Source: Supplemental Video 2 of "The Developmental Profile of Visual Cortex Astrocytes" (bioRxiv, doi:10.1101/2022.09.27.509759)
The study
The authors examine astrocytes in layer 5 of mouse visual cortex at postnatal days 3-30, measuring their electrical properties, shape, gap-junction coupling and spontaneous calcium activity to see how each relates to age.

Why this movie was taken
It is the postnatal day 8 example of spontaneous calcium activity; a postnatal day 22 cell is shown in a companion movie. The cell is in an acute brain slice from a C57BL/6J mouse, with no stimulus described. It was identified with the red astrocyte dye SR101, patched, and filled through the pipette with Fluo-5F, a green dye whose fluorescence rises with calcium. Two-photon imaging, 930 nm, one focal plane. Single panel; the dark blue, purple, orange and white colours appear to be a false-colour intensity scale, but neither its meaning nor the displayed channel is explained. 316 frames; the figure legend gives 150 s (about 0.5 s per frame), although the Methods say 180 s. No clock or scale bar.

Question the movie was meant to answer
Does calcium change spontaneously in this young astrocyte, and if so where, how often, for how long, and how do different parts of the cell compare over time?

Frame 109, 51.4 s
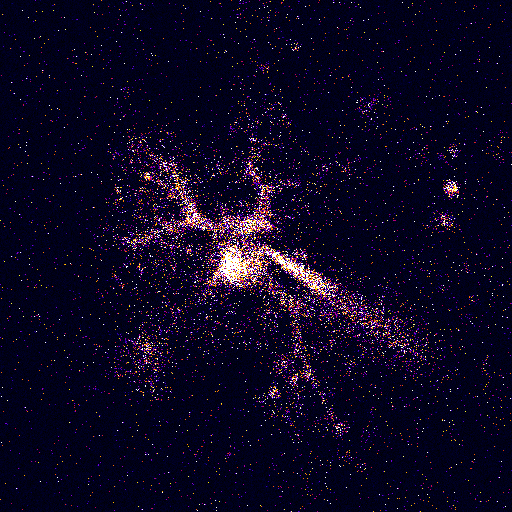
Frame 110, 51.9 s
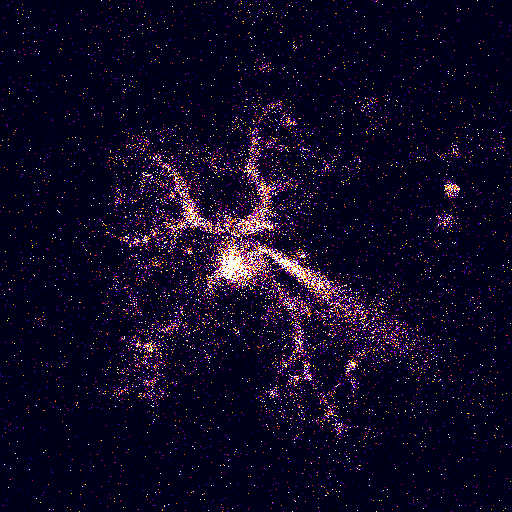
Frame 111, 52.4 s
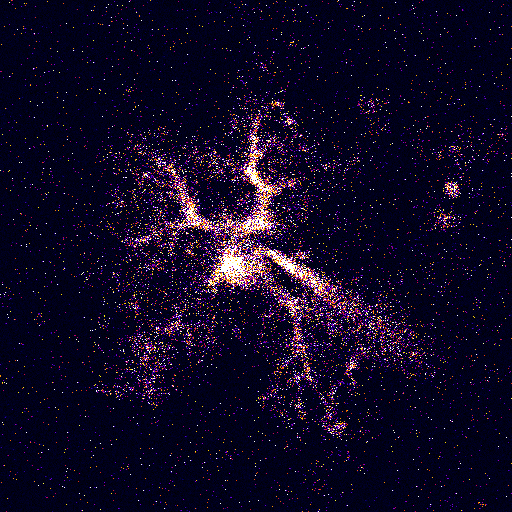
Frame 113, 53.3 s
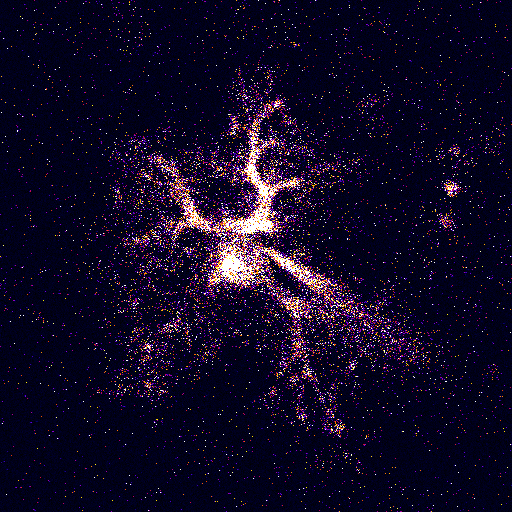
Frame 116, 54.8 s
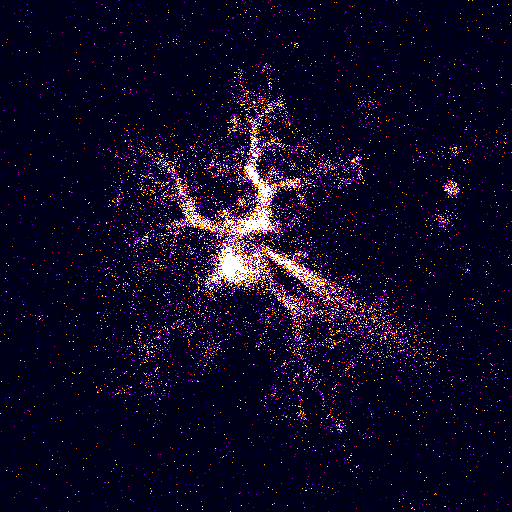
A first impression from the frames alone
Distant fine processes rise within about one frame; the soma joins about 2 s after the main branches. Seen: between 51.4 and 52.4 s, processes on several sides of the soma brighten together, before the side-twig branch fills and before the soma rises at 53.3-54.8 s. The shaft presumed to be the pipette stays steady, which argues against a gain or focus jump. Established: in adult cortex, evoked astrocyte rises can start in the arbor and enter the soma once enough of it is active. Inference: one wave diffusing between separate arbors looks too slow, so a shared input (transmitter, neuromodulator, network burst or whole-cell depolarisation) or a common IP3 rise may recruit the arbor. This would mean the arbor-to-soma order already exists at postnatal day 8 without an applied stimulus.

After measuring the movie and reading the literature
Young astrocyte lights up from its edges inward
In the single large calcium event seen in one unstimulated 8-day-old mouse astrocyte, separate outer branches rose within about half a second of each other and the cell body followed about two seconds later; what set the event off is not known.

What cannot be tested comes first. There is one arbor-wide event, in one P8 cell (1 of 1); the P22 movie has none (0 of 1). Patch current, red channel and the third dimension are missing, so the trigger is open.

The order itself is real. I turned the false colour back into intensity exactly and measured each part of the cell. At frame 108 both lower territories are silent; at 109 they are on at 24 and 8 SD, together with the left side branch. The upper twig and right branch follow at 110, the branch stem at 111, the soma at 113, and the right side twig last. The soma trails the lower processes by about 2.2 s and the stem by about 1 s, so the first reader's "2 s after the main branches" is too long. Saturation does not create the delay: the less saturated rim jumps at the same frame, and branch signals reduced to somatic size were never as late (0 of 2,000 per branch). Drift, focus and gain are not evident.

Is it one wave or several starts? Within two branches activity moves inward at roughly 11-15 um/s, yet two territories 23 um apart begin within one frame. That favours several starts. Two results count against it: the left side branch begins to climb about 1.5 s earlier, and only 2% of previous windows climbed as much; and latency does not fall smoothly with distance from the soma across the cell. A source above or below the plane remains possible.

The surroundings also brighten briefly, at the four highest frames of the movie (110-113), with more photons and an unchanged dark level. I first took this as support for a shared trigger. It is weaker than that: the field reaches half-height about 0.3 s after the first outer sites. It is less uniform than a simple light leak, but it does not follow background dye either. Coupled neighbours exist at this age (Fig. 3F), and may be responding too. Shared drive stays my leading guess at about 0.4, against 0.35 for one hidden or left-sided source.

The paper already reports large events covering most branches at this age and plots this one, with the later somatic peak visible in Fig. 5A. It does not measure the order. Arbor before soma, by about 2 s and above about 23% of the arbor, is established for evoked cortical responses. Here 30-48% was active as the soma joined, which is compatible but proves no threshold. What is left as new is one clear, unstimulated P8 example. Fast volumetric imaging with patch current and neuropil calcium, with and without tetrodotoxin, would decide the cause.

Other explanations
1. One intracellular source, out of plane or in the left branch, reaching several branches (0.35). For: single plane at 2.1 Hz; left branch leads by about 1.5 s and few earlier windows match (2%); a plane fit explains 43% of latency (31 um/s). Against: starts 23 um apart within a frame, with no in-plane connection lit; inward movement in two branches.
2. Electrical step or whole-cell depolarisation via the pipette (0.07). For: cell was patched, trace not shown. Against: late soma and later side twig; does not brighten surroundings.
3. Same chemical trigger everywhere, soma slowed only by its small surface-to-volume ratio (0.13). For: thin processes respond fast; fitted onset of the soma rim (110.0) overlaps the stem. Against: frame-by-frame, rim and core stay within 2 SD until 113; the thin side twig is later than the soma. It may contribute.
4. Display, drift, focus or saturation for the order (<0.03). Calcium-insensitive red channel not available, so a focus step is excluded only by the steady pipette and bright spot.
5. Source of the field signal. Uniform stray light: disfavoured, excess is less uniform than an injected uniform leak (p 0.0025 at 16 px; 0 of about 400 at 32 and 64 px); patterned leak not excluded (0.1). Dye-bearing neighbour or own astrocyte processes (0.5): Fig. 3F shows coupled cells at P7-9, and left precedes right. Against: excess is not larger where the background is brighter (relative excess r -0.18 to -0.65). Other neuropil 0.2; unknown 0.2. Detector carry-over rejected (r 0.05 with cell brightness).

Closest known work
Nearest: PMC11649242 (passages opened), mouse somatosensory cortex in vivo plus slices. Same: arbor precedes soma (11.1 vs 13.2 s after stimulus, about 2 s), soma recruited above about 23% of the arbor; threshold said to hold without stimulation. Differs: sensory- or ATP-evoked, about 1,000 responses. New here: only one unstimulated P8 visual-cortex example.
PMC11089000 (passages opened): adult hippocampus in vivo, inward spread over seconds including spontaneous behaviour, gated by locus coeruleus; some events fade before the soma.
PMC10278990 (passages opened): locomotion-related rises start in distal processes, then soma.
PMC387267 (passages opened): P12-16 rat cortex in vivo, somatic signals; coordination between neighbours increases with neuronal bursts; no within-cell order in passages read.
PMC7957061 (abstract only): modelled spontaneous fluctuations in thin processes.
PMC7016939 (abstract only): neonatal network bursts, slow sodium fluctuations in astrocytes.
Early slice studies named in the papers (Parri 2001, Nett 2002, Aguado 2002) were not available to open, so prior description of this order at this age cannot be excluded.

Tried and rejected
Soma delay as a saturation or low-signal effect: rejected. Repeated frames, drift, gain: rejected. Whole-cell centripetal gradient: not found. Field signal as the trigger: not supported, it lags the first sites. Field signal as uniform stray light or detector carry-over: disfavoured. Field signal following background dye: not found, correlation negative. Left-to-right sweep of the field: left is stronger and earlier (frame 109, 2.5 vs -0.1 SD), suggestive only, and with the wider margin the right half is significant at one frame only (3.3 SD at 112). Left branch as chance oscillation: my first view, weakened by a check. A 23% threshold: untestable on one event; later local activity reached 15% of tiles without a fast somatic rise. P22: largest event is local to the left arbor, preceded by a local rise beside the soma, which is not the same order. Not pursued: afterwards the cell sat below its earlier level in all regions measured (ratio 0.41-0.92) and the lower-left site began repeated rises.

